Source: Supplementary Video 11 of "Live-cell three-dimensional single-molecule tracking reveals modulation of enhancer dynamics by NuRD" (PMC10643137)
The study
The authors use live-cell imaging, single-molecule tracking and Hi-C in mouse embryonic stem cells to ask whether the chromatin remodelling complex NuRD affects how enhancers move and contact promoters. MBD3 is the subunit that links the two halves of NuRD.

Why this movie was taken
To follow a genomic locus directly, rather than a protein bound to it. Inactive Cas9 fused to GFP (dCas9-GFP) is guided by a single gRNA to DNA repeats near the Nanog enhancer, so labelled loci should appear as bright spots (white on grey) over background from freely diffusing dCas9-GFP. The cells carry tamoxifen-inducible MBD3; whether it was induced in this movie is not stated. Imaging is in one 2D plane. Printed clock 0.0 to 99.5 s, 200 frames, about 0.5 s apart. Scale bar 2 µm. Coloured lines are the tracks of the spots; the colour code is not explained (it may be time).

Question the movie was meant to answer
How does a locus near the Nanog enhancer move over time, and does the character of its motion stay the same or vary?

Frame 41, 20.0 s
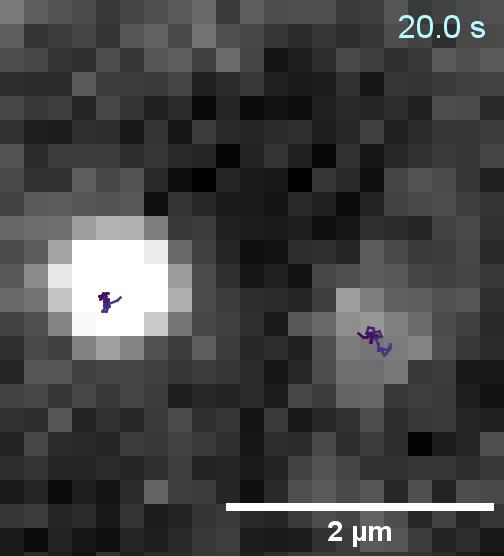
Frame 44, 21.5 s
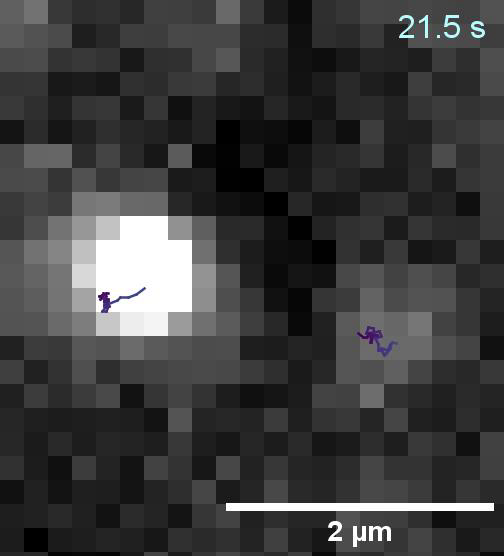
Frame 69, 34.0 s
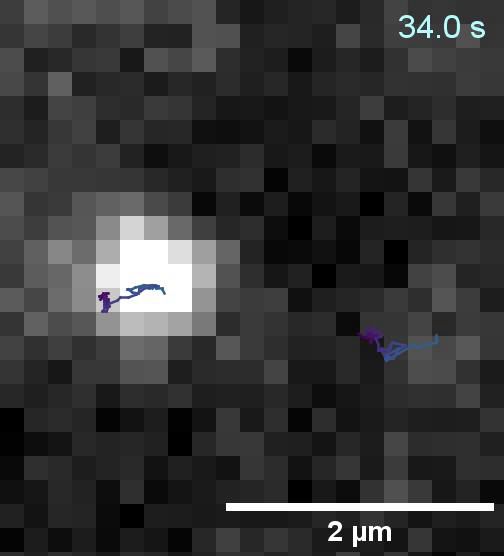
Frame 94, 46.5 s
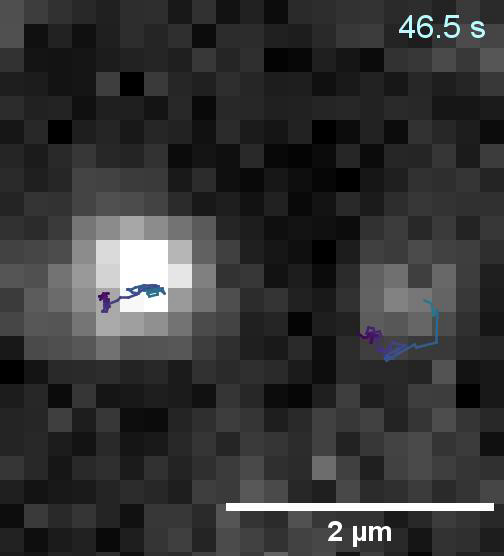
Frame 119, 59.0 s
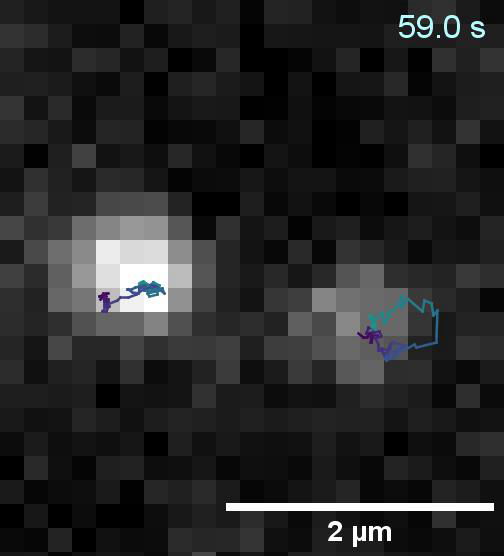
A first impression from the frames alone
Two loci about 2 µm apart swing in step while the rest of the nucleus stays still. Seen: both loci fall back by about 27 s, go outward by about 33.5 s, turn back by 36.5 s and go out again by 39.5 s. The weaker locus's track has few detections from 28 to 44 s, so its part rests on averaged signal. The earlier analysis gave a correlation near 0.7 over 2 s steps, with 2 to 4% expected by chance. The coupling is not permanent, since only the weaker locus moves across the line from 37 to 43 s. Inference: the loci may ride on one mechanically coupled chromatin region or on a flexing stretch of nuclear edge. If they are the two alleles, this would be allele-to-allele mechanical coupling through shared surroundings. A lag is also possible, because the weaker locus's largest outward excursion follows the brighter one's run.

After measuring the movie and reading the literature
Two labelled DNA spots drift back and forth together
In one mouse stem-cell nucleus (1 of the 2 two-spot nuclei measured), two labelled DNA spots about 1.8 µm apart tend to move the same way along the line joining them while the nucleus as a whole does not shift with them; the cause is untested, and a neighbourhood of chromatin moving together, already known in bulk imaging, is the simplest candidate.

What could not be tested comes first. Chromatin and lamina are unlabelled, there are no fixed cells, and there is one Nanog cell. The one other two-locus nucleus, Tbx3 at 3.1 µm, shows no correlation, although common motion of half the Nanog size would have been detected. So the finding stands in 1 of 2 cells, and its cause is open.

What is seen: two dCas9-GFP foci about 1.8 µm apart lie low in one nucleus. I re-tracked both from camera pixels, borrowing the wider field of Video 9, the same cell. Both fall back by 27 s, run outward by 33-34 s and are further out by 39 s. The outward run (0.27 µm left, 0.4 µm right) is far above error; the dim focus's turn at 36 s is about twice its error. Along the joining line, 2 s steps correlate at 0.52 raw and 0.68 smoothed. Surrogates with the same spectrum reach this in 0.1-0.4% of cases, but in 5-10% if the best window may be chosen. The stronger support is outside the chosen window: 0.35-0.51 after 50 s (p below 0.01) and 0.40-0.53 over the movie (p below 0.001). There is no clear lag.

What went against it: before 20 s the coupling along the line is negative; across the line it is absent, and negative after 50 s. Unrelated foci reach window correlations as large as -0.81 with the dim spot, so the window value alone is weak. The authors' own detections have the same sign, 0.38 over the movie, but are too sparse in the window to test it.

Artefacts: mean nuclear shift is uncorrelated with either focus and subtracting it changes nothing. Two distant foci are static at the turning points, against rotation. A simulated static dim focus beside the moving bright one does not give the excursion. 'The rest of the nucleus stays still' holds only on average; blobs move locally. I could not identify a moving patch: neighbours gave mixed answers, so shared chromatin, a flexing edge and some chance remain, and no allele link is shown.

The passages and figures I read analyse each locus alone; Extended Data Fig. 6 was not opened. The review file debates cell movement as a source of directed motion. Micron-scale coherent chromatin flow is already printed, as are coordinated locus pairs in yeast at shorter range. I judge this a probable single-cell case of a known kind.

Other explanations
(1) Chance agreement of two slow independent walks. For: one pair; best-window p 0.05-0.10; negative coupling before 20 s; unrelated foci reach window values as large as -0.81, so a window value near 0.7 alone is weak evidence; the Tbx3 pair shows none. Against: whole-movie p below 0.001 and second-half p below 0.01. About 20%.
(2) Flexing nuclear edge or lamina. For: the loci lie near the edge, and the strip to the right correlates in 24-50 s (0.54, 0.59). Against: that strip has 0.17 over the movie, 0.77 px scatter, and was one of eight regions; the strip below is negative. No lamina label, so not separable. About 15%.
(3) Tracker error or cross-talk from the bright spot. For: single simulated windows reached r = 0.41, whole-movie values 0.31. Against: ten simulations of a static weak spot gave a mean whole-movie r of about 0.06 and at most 0.55 px of false range, against about 3 px seen. About 7%.
(4) Whole-nucleus rotation. Against: foci at (99,46) and (47,94) stay within 0.3 px at the turning points. Rotation was not fitted directly. About 3%.
(5) Stage, camera or whole-nucleus drift. Against: nuclear shift uncorrelated, and a 1 px injected shift is recovered as 1.00. About 2%.
(6) A specific allele-to-allele link. For: one gRNA, two foci. Against: nothing shows the foci are alleles or are linked to each other. About 3%.

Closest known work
Nearest: PMC9225503 (opened by passages): dense optical flow in human U2OS cells; chromatin motion is directionally correlated over about 4-6 µm at lags of tens of seconds, depending on transcription. Same: coherent motion over microns and seconds. Differs: bulk DNA, human cells, no individual loci. Left as new: only that one pair of labelled foci in one mouse ES nucleus appears to show it.
PMC8195609 (opened by passages): pairs of yeast loci, including a two-allele URA3 experiment, analysed for coordinated steps over 40 s movies; clustered, nuclear-pore-contacting pairs are coordinated at hundreds of nanometres, and unclustered controls are not. Differs: yeast, shorter distance.
PMC7168861 Hi-D (opened by passages): mobility domains of 0.3-3 µm; cites micrometre-range correlated motion. Differs: bulk label.
PMC10022681 (opened by passages): CRISPR locus tracking on human chromosome 19; I saw no pair-motion result in those passages.
PMC9882297 (search abstract only): enhancer-promoter pairs in fly, same chromosome.
PMC3785772 and PMC6061878 (attempted, not in the open collection): not read.

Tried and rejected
Single-frame (0.5 s) steps: no correlation (about 0); the weak spot's single-frame error is about as large as its steps. The first fit hit its bound at x = 18 px, so it was redone on a composite with Video 9. The first bottom-right registration region contained the printed scale bar and was discarded. The suggested lag of the weaker locus was not supported. Registering strips and tracking faint foci to find the moving patch was inconclusive, with several negative correlations. Whether Fig. 4a is one of these two tracks could not be settled.

